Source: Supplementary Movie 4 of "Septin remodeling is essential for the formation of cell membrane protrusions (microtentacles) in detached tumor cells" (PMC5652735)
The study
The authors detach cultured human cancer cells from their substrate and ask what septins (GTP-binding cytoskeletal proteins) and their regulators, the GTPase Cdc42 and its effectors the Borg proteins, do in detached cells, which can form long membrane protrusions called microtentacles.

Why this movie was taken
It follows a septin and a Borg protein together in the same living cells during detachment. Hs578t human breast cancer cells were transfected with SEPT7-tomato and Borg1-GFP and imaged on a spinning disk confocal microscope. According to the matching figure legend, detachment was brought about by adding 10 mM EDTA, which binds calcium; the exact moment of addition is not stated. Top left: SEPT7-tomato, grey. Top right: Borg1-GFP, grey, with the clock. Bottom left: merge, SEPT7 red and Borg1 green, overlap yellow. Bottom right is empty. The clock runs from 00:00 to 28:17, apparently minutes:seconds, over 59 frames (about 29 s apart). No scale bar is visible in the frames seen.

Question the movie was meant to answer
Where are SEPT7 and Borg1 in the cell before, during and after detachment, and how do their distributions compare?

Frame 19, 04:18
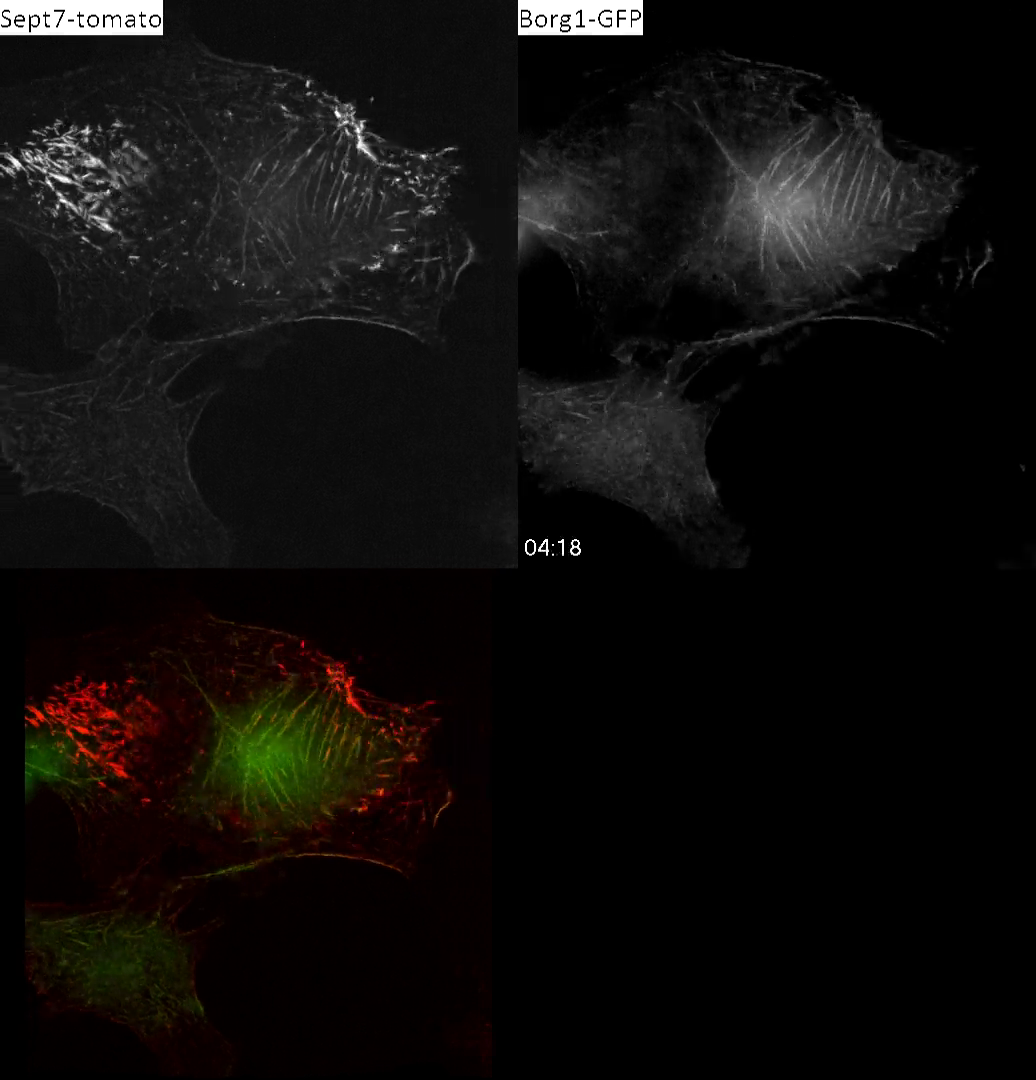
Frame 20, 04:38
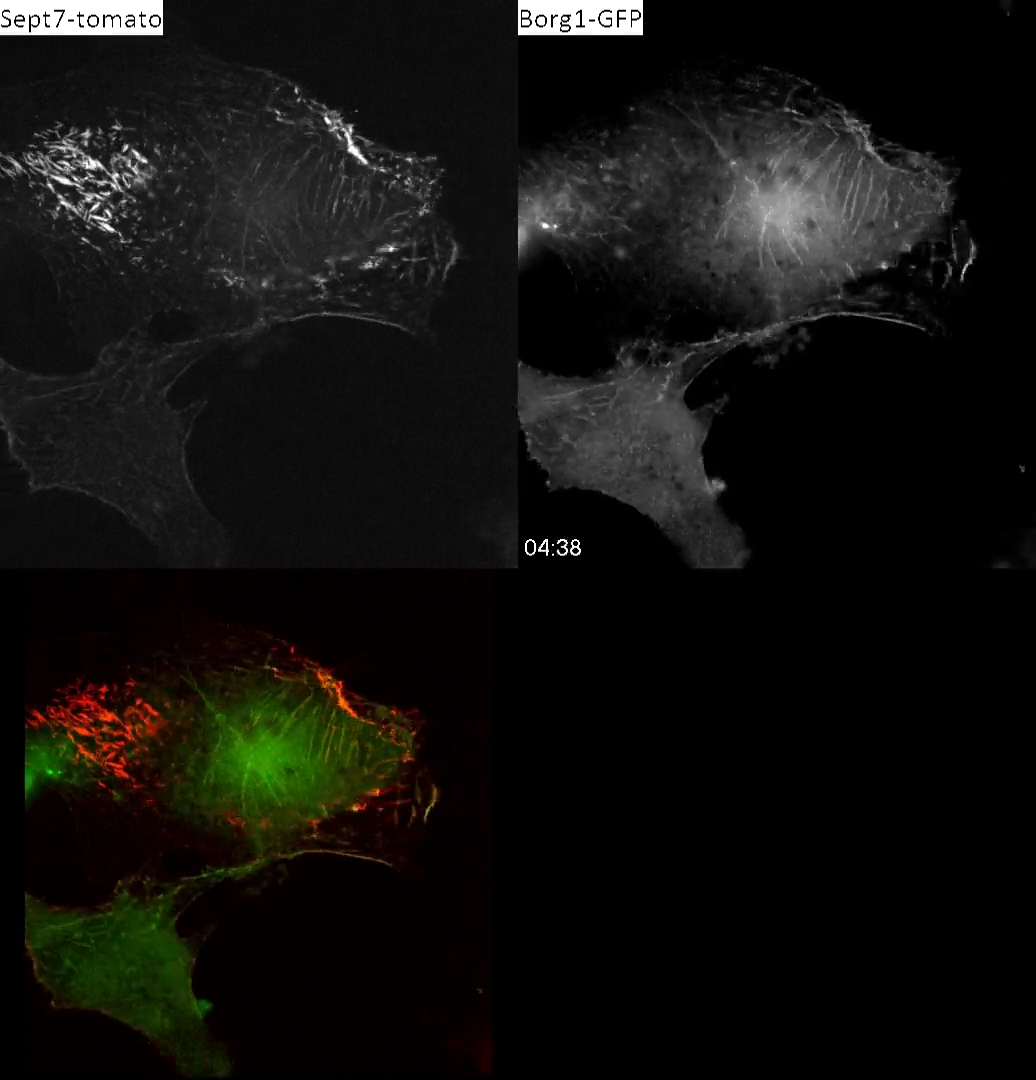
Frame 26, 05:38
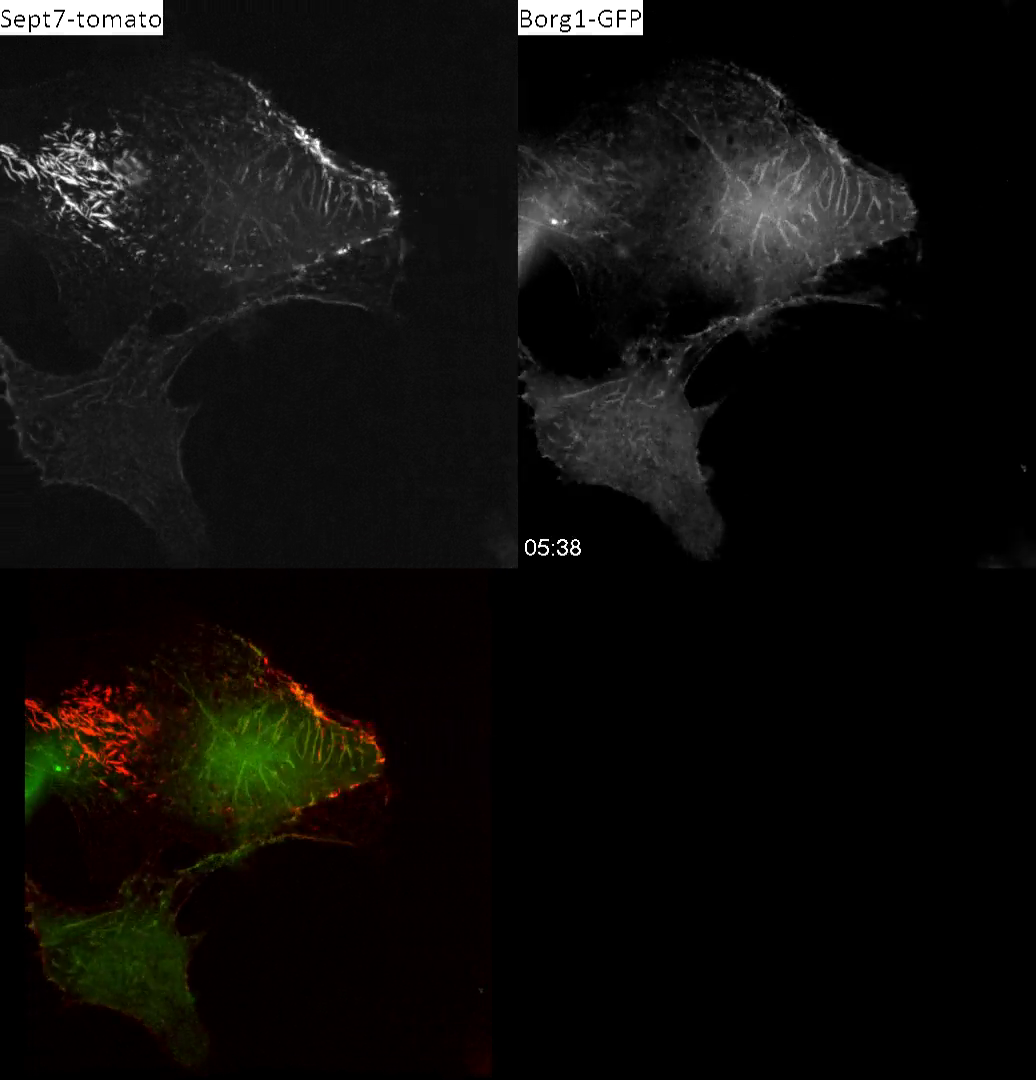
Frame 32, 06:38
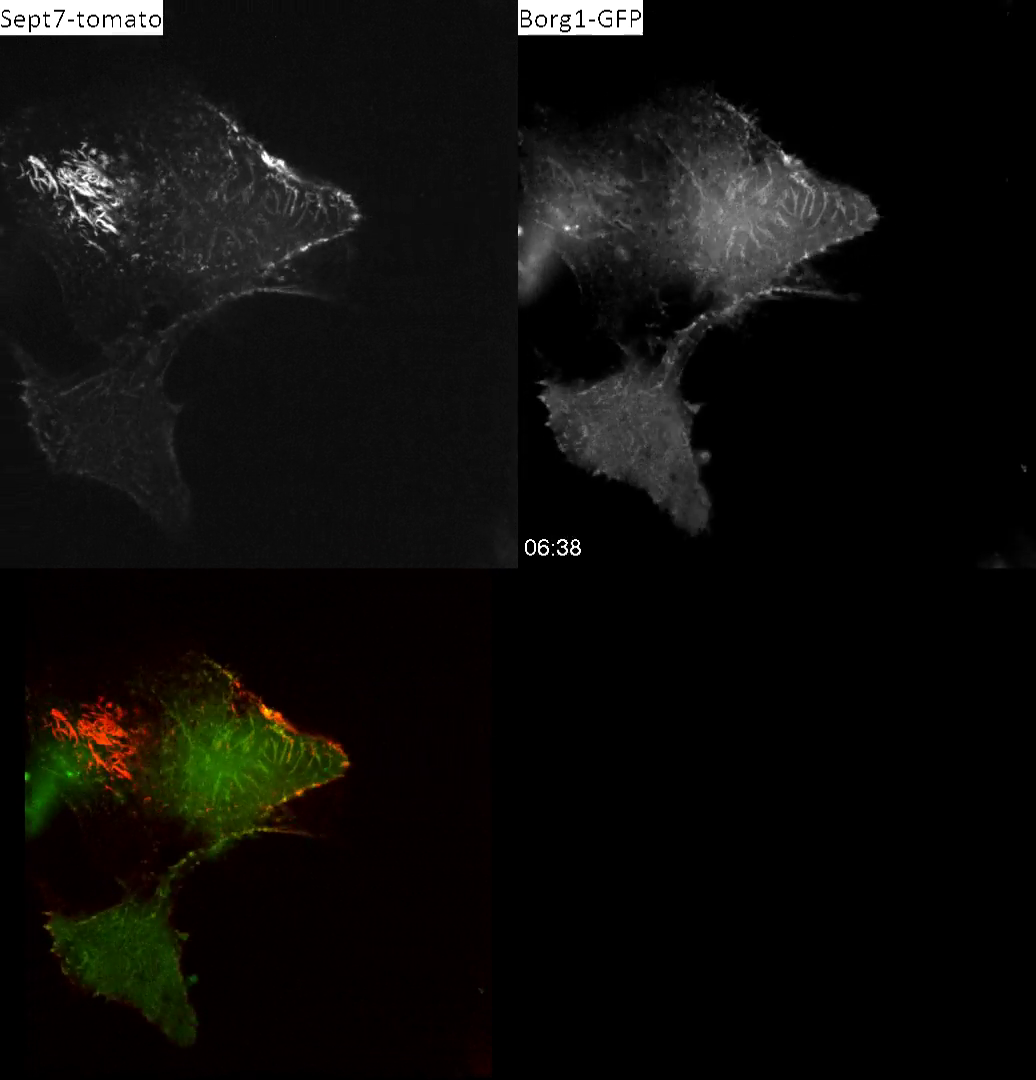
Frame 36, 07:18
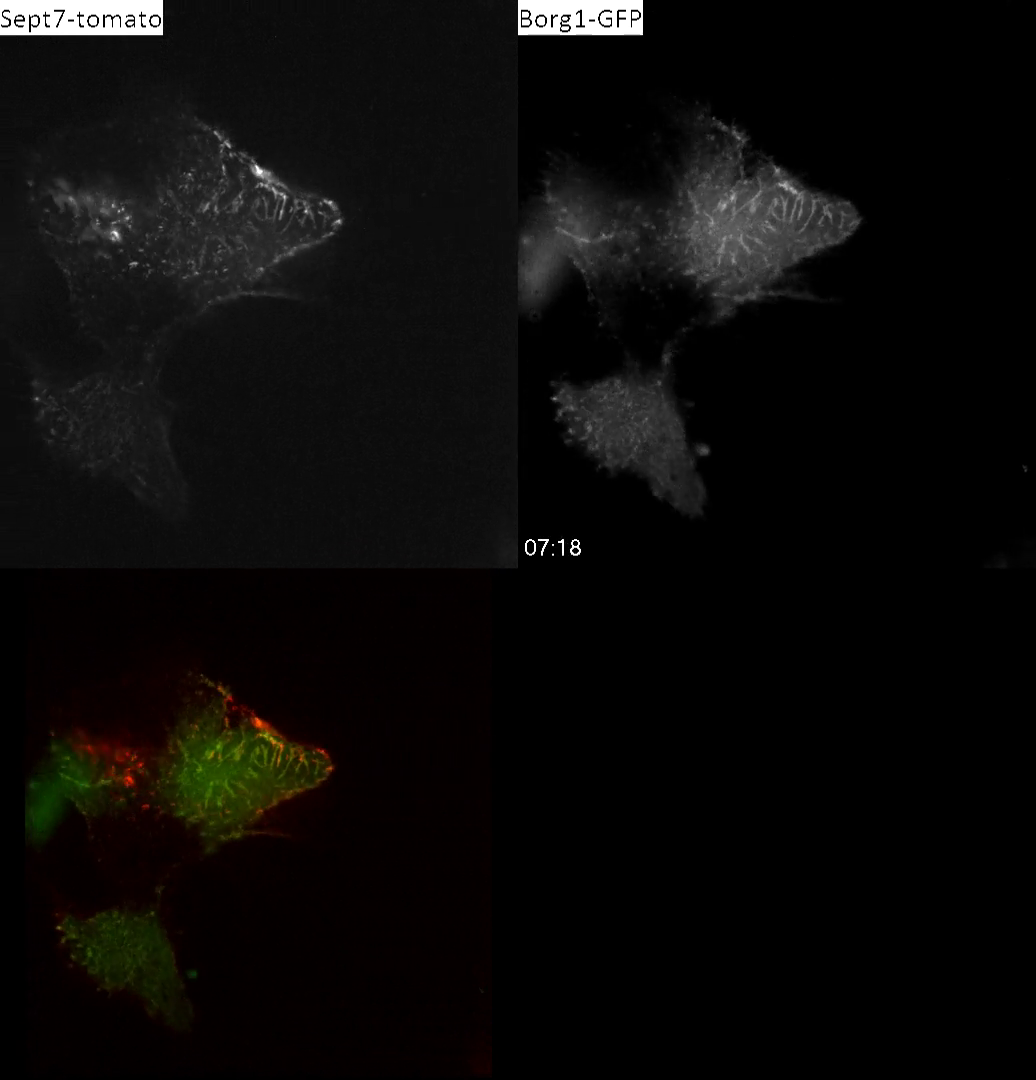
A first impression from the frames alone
SEPT7-dominated margin gains Borg1 as it becomes compacted cortex, while the internal SEPT7 patch of the same cell stays Borg1-poor. Seen: the SEPT7 structures that crowd into the upper beak edge are SEPT7-dominated in the merge at 02:56-04:18, mixed by about 05:38, and strongly double-labelled by 09:38-13:17. The rod patch in the trailing half stays SEPT7-dominated and Borg1-poor to the end. Inference: faster tomato bleaching would shift the ratio in both places, so the patch acts as an internal control and suggests that Borg1 joins septins at the contracting cortex, or that a second, Borg1-bearing septin pool arrives there. Known: Borgs bind septins and Cdc42, so local Cdc42 state or exposed septin binding sites could matter. This would make SEPT7 position, not only SEPT7 amount, decide Borg1 loading. A cytosol contribution to Borg1 at a thicker edge is the main alternative.

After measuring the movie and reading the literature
Borg1-poor septin rods stay inside rounding cell
In one detaching breast cancer cell the septin-bearing edge ends up about two to four times richer in Borg1 than a patch of septin rods inside the same cell, but the patch was already Borg1-poor before the cell moved, and most of the apparent early gain at the edge comes from image brightness settings, cytosol and a focus change.

The tests that matter most went against the proposed time course. It says that SEPT7-rich structures at the retracting edge gain Borg1 as they compact, while an internal SEPT7 patch does not. This rests on one cell. When the signal expected from plain cytosol is subtracted, the margin shows no lasting gain: Borg1/SEPT7 is 0.29 at the start, 0.38 at 04:58 and about 0.03 at 06:18 and 06:58. Fibres inside the beak gain more than the margin does. The patch, meant as a flat control, rises too. No soluble GFP, binding mutant, z-stack or raw data exists to test mechanism.

The early colour change has ordinary causes. The Borg1 panel is cut off at black and its floor jumps twice, between 03:47 and 03:58 and between 04:18 and 04:38. Up to half of the margin band shows no Borg1 in the frames that looked SEPT7-dominated. Imposing the floor shifts reproduces about 80% and 50% of the two steps. The next rise, 08:19 to 09:23, spans a 64 s gap and a move from the basal to the middle plane.

Two things remain seen. First, before detachment the patch is already about three times poorer in Borg1 than the margin or beak at equal SEPT7 contrast: 0.10 [0.08-0.12] against 0.33 [0.22-0.42] and 0.36 [0.31-0.40]. Second, from about 10:25 a true double-labelled rim exists. Its Borg1 signal exceeds a filled-cell prediction two to three fold, and its ratio exceeds the patch with separate intervals in 8 of 9 frames; frame 51 overlaps, and a finer filter gives 7 of 9. After cytosol subtraction the late contrast is typically two to three fold, no larger than at the start.

The simplest reading, which is inference, is that Borg1-poor rods and Borg1-richer fibres pre-exist, both proteins form the cortex, and leftover rods stay inside. Excess tagged SEPT7 probably contributes, since Borg1 per SEPT7 falls with brightness in rim and beak. Loading of old rods at the edge is untested because they cannot be followed through the refocus.

The paper reports that both proteins move to the membrane. Its Figure 4B shows a yellow rim and internal red spots without comment, and Figure 4A and Supplementary Figure 4A show septin filaments weak in Borg1. Place-dependent Borg-septin pairing, cortical in rounded cells, is published for Borg3 and SEPT9. What is left is one measured example. Neither of the two other movies opened contains Borg.

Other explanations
1. Display floor and refocus make most of the apparent time course. For: +17 grey steps, clipped early margin, 64 s gap and plane change. Against: late contrast remains at frames 46-54 with little clipping (4-12% of the band from frame 20 on). For the early colour change about 80%; for the late difference about 10%.
2. Cytosol at a thicker edge. For: subtracting it brings the margin to 0.03 at frames 30 and 34, and it equals the whole margin signal at 36-41. Against: 0.62-0.77 remains late. About 70% for frames 22-41, 10% for the end.
3. Unequal bleaching. Against: margin SEPT7 contrast 35.9 at frame 3, 32.9 at 52, although these are not the same structures or plane. About 10%.
4. First reader's claim, that compacting margin septins load Borg1 by position. For: late rim above cytosol and above patch. Against: no gain before 08:19 after cytosol subtraction, interior gains as much, no tracking across 42-43. About 12%.
5. Overexpressed SEPT7 rods outnumber Borg1. For: ratio falls with SEPT7 brightness (beak 0.98 to 0.22 at frame 1; late rim 2.2-2.8 to 0.5-0.6 at frames 50-59), some rods saturate. Against: patch is lower at matched brightness. A contributor, about 45%, compatible with the main reading.
6. Patch belongs to an overlapping second cell. For: sharp left border of the Borg1-bright area at frames 38-44. Against: one closed outline later. About 12%.

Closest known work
Nearest for the biology: PMC7480113 (passages opened). Borg3 decorates perinuclear but not peripheral fibres and, in rounded melanoma cells, lies at the cortex with SEPT9 and moves SEPT9 there. Same: Borg-septin association depends on place and is cortical in round cells. Differs: Borg3/SEPT9, not detachment.
PMC5652735 (source, opened): same proteins, experiment and cortical end state. Left as new: only a measured Borg1-poor SEPT7 patch before and after rounding in one cell.
PMC5331892 (passages opened): Cdc42 cycling controls Borg2 location; mechanism only.
PMC11698036 (passages opened): Borg5, septin populations with different partners, lateral cortex.
PMC5134998 (passages opened): review; Borg1 binds and bundles septins.
PMC11952830 (only the abstract was returned): Borg2 binds septin and actin.

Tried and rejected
Merge colour as evidence: floor shifts change it. Automatic late patch ROI: drifts onto beak filaments, replaced by hand boxes. My earlier statement of a 4-5 fold late difference: too high after cytosol subtraction and wider sampling. My earlier reading that the lower cell's rim shows Borg1 independent of SEPT7: withdrawn as evidence; at matched contrast its ratio is 2.4-3.1 versus 1.6-2.2 in the upper cell, but that is 1 cell with unknown relative expression. Misregistration and duplicate frames: none found. A check failed on an import.

